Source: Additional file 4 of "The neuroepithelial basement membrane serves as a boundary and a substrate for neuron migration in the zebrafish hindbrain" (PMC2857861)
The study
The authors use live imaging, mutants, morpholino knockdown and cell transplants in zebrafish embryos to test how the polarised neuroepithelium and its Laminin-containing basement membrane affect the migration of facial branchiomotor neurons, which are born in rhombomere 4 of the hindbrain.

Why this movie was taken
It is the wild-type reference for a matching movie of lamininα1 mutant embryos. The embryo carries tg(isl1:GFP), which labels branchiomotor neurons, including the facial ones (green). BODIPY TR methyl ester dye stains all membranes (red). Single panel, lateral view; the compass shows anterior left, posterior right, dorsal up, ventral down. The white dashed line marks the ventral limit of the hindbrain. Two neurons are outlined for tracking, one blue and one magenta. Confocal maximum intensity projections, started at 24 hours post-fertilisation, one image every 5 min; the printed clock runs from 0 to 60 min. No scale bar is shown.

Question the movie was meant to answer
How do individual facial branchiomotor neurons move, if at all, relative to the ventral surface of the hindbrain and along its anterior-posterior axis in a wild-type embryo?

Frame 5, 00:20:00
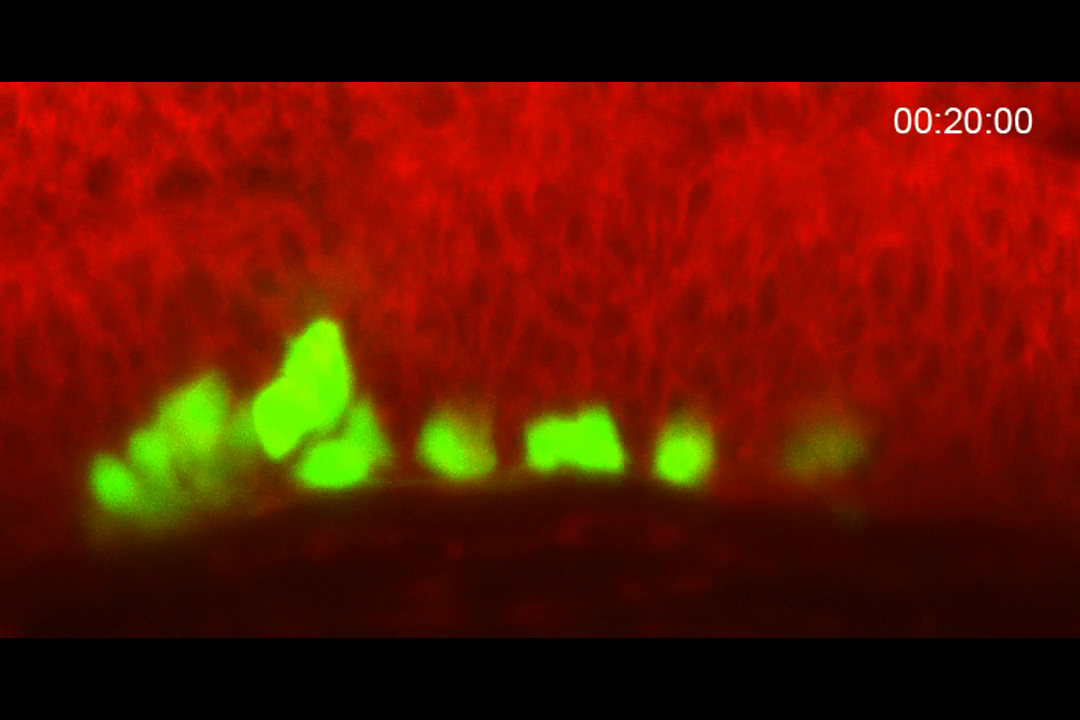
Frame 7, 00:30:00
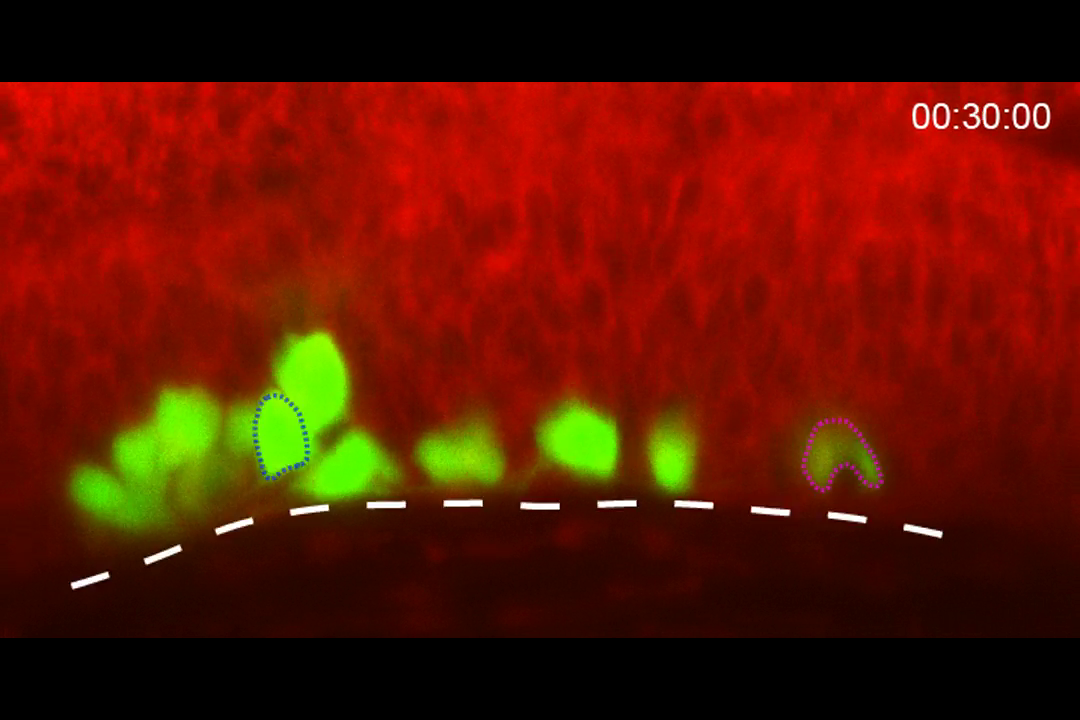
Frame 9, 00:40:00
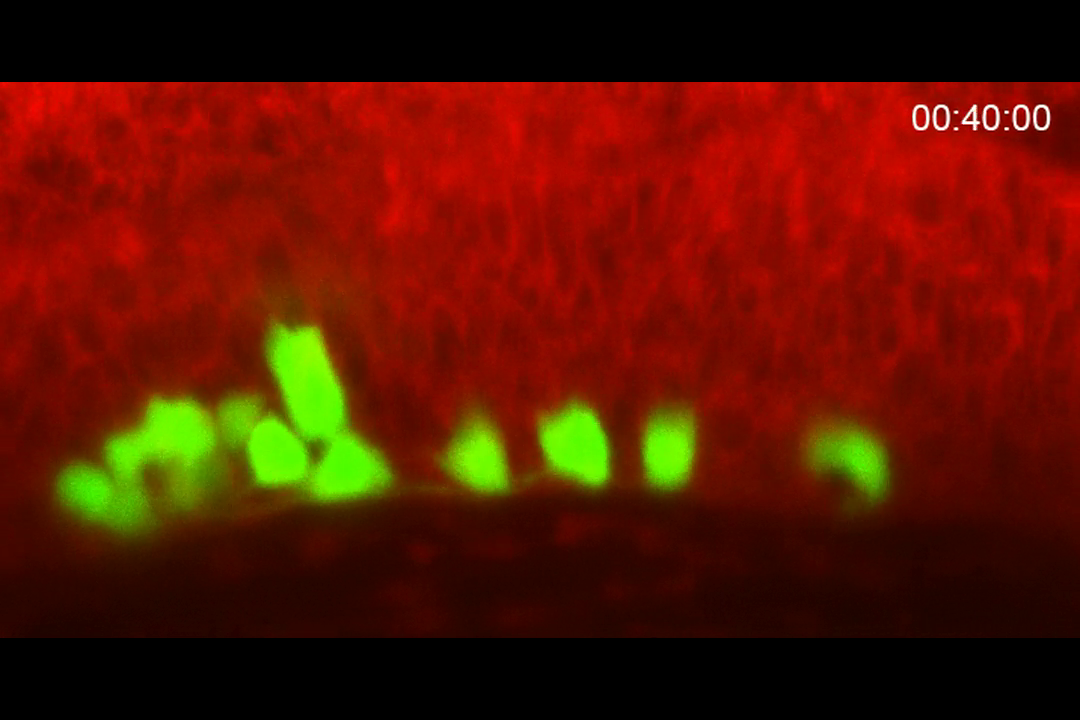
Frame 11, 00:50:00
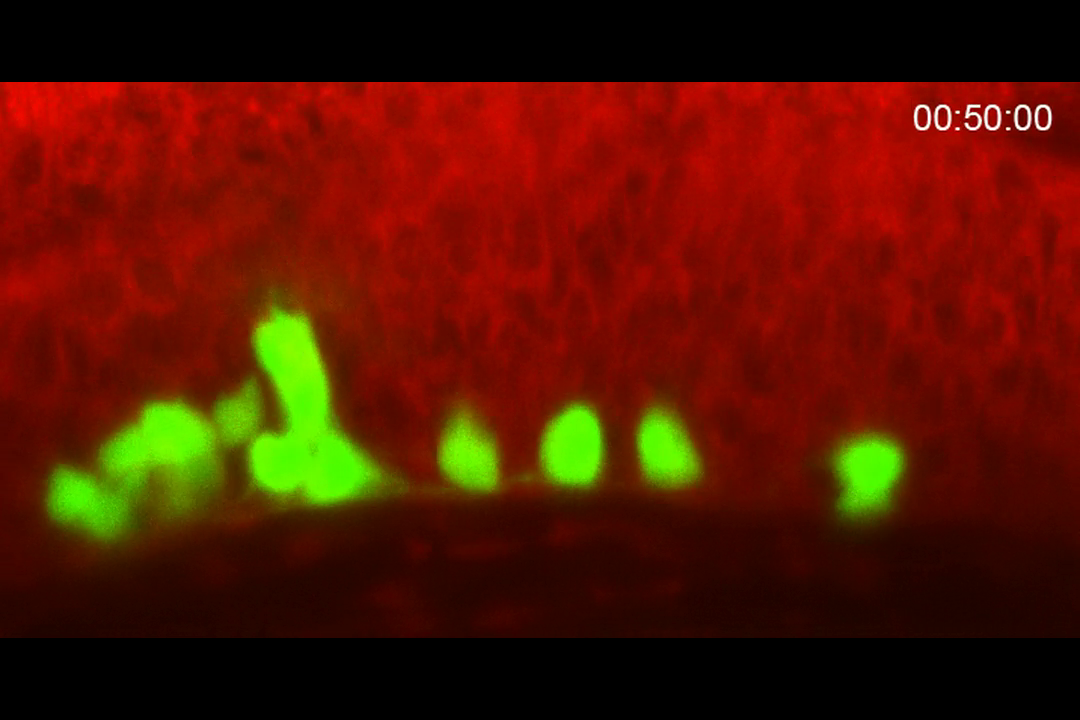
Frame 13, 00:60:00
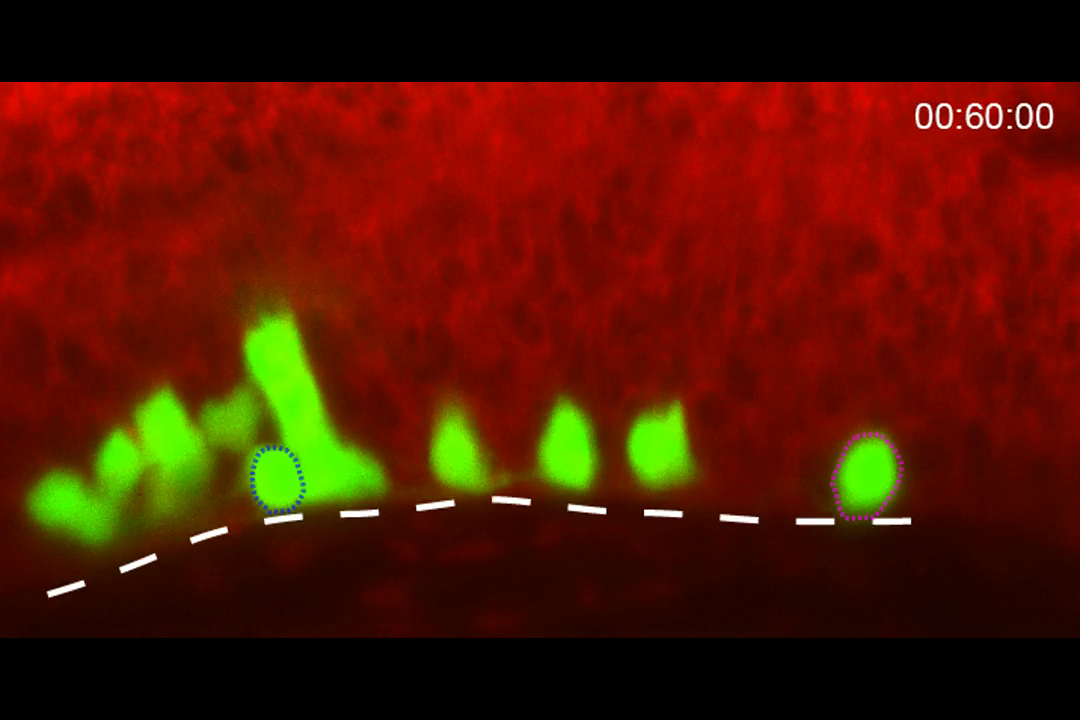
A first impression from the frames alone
A facial neuron takes on a tall, neuroepithelial-like column shape while its neighbour compacts onto the basal surface. Seen: the dorsal partner is rounded at 30 min, then narrows and lengthens along the apicobasal axis. By 50 to 60 min it is several times taller than wide, with a blunt, slightly frayed dorsal end. The dorsal end drifts anteriorly at about the tissue's pace while the lower end stays back, so the cell tilts. Over the same period the blue-tracked neuron, a few micrometres or less away, shortens and reaches the ventral limit. Known: progenitors of this epithelium span apical to basal. Inference: a migrating neuron may keep or regain an apicobasal attachment, so neighbours in one wild-type embryo could be at opposite stages of leaving the epithelium. If so, a column shape alone would not mark a mutant defect. Overlap of two cells in projection is the main alternative.

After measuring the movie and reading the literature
A motor neuron's outline becomes a tall column
In one normal zebrafish embryo, one glowing outline among the migrating facial neurons stretched within ten minutes into a tilted column a little over twice as tall as wide while the neuron beside it rounded up on the hindbrain floor, but the movie cannot show whether the column is one cell or two, or whether its top is attached to anything.

The tests that would settle this finding, optical sections and a junction marker, cannot be run on this movie. What remains is one column in one wild-type embryo.

Facial branchiomotor neurons are born in rhombomere 4, descend to the basement membrane and then move posteriorly. Beside the blue-tracked neuron, one outline changes shape. Between 30 and 45 min, while separable from its neighbours, it goes from 93 x 60 to 126 x 48 px with 10% more area. The change occurs between 35 and 45 min at every threshold from 150 to 245. It is the only object above ratio 2 (1 of 8 in frame 10). Its tip keeps pace with the drifting tissue while its lower end lags, so it tilts. The blue neuron shortens and descends.

The claim of a cell several times taller than wide at 50-60 min fails. From frame 11 the base is fused in projection with a lower neuron, as Figure 8A also shows. Cut at the waist the ratio is about 1.9-2.3, and length no longer grows. The cut is a judgement and may remove some of the column.

Whether it is one cell is open. Near-constant area favours one cell stretching. Against this, the outline covers about 1.9 times the area of each neighbour, and late frames show two dark nucleus-sized profiles with a bright band between them. A dim fringe first looked like a second cell, but isolated neurons have such edges too. Saturated GFP hides any internal boundary. I put one elongating cell at about 0.5, two overlapping cells at 0.35, and a change of depth or orientation at 0.15.

Apical attachment is untested and not favoured. Any wedged cell would move with its tissue. A hooked dorsal process seen at 0-5 min was gone by 10-15 min. The apical domain is at the midline, and centrosomes of neurons above the basement membrane are mostly ventral and medial.

The column is visible in Figure 8A without comment in the passages read. The paper already describes amoeboid neurons crawling over one another and neurons at different heights. Dorsal movement of facial neurons is known when Cadherin-2 is blocked, and delayed endfoot withdrawal in chick. The other movies offer no fair comparison. This is a real but modest shape change, seen once, whose cause and cell number remain unknown.

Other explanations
1. Two GFP neurons overlapping in the maximum projection, about 0.35. For: area about double that of the neighbours; two dark profiles; a dimmer anterior-dorsal fringe in frames 7-10 (edge width 12.8, 10.0, 7.8, 9.5 px against about 6 on the posterior side; 6.5 by frame 13). Against: near-constant area, whereas two bodies sliding apart should add area; asymmetric edges also occur on isolated neurons (15 against 5 px, 6 against 15 px); dark profiles may be unlabelled nuclei at other depths.

2. The cell rotating, or moving in or out of the imaged depth, about 0.15. For: frayed flat tip, haze above it, and another neuron (magenta) fading and returning in this movie. Against: the narrowing is progressive over three frames.

3. Retained or regained apical attachment, the first reader's idea: about 0.12, a special case inside the single-cell reading. For: tip keeps pace with the tissue; a dorsal process existed at 0-5 min. Against: any cell wedged in tissue keeps pace; that process was withdrawn; the paper's centrosome positions; no marker.

4. Drift or splicing: rejected as the cause; drift was measured, and the shape change is internal to the outline.

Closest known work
Nearest: PMC2857861 (source, opened). Same embryo; reports ventral descent, amoeboid shape and crawling over each other. Left as new: only the described time course of one column-shaped outline, of unknown cell number.

PMC5055392 (opened): facial neurons lacking Cadherin-2 function make apical and dorsal movements between neuroepithelial cells within r4; similar ectopic dorsal neurons in pk1b mutants. Same place and direction; mutant soma displacement rather than wild-type elongation.

PMC4798406 (opened): filopodia of wild-type facial neurons in r4 point both anteriorly and posteriorly, then polarise in r5/r6. Protrusions, no column.

PMC5945229 (opened): chick prospective neurons stay attached at the ventricular surface for up to 20 h and withdraw the endfoot as differentiation markers begin. Same idea; different species and region, and an earlier stage than isl1:GFP-positive cells.

PMC2988773 (opened): mentions an apical process in migrating retinal ganglion cells; analogy only.

PMC5653239, PMC7892903 (abstracts only): neuronal delamination generally.

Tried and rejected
- Aspect ratio 2.9 at 50-60 min: rejected, base fused with the lower neuron; about 1.9-2.3 after the cut at y=420.
- Edge softness as a two-cell test: rejected as non-specific after the control on isolated neurons.
- Counting nuclei in the dye channel: goes against one cell but is not decisive; the two lower neurons show dark centres, yet a projection cannot tell their nuclei from unlabelled ones.
- Internal boundary in green: impossible, saturated along the column.
- Threshold 120: not usable, merges with neighbours.
- Frames 1-6 segmentation: the partner is mostly fused with other cells, so its early withdrawal is by eye only.
- First registration script failed and was redone; the ventral strip correlated poorly at some steps and was not used.
- Mutant movie as negative control: cells merged.

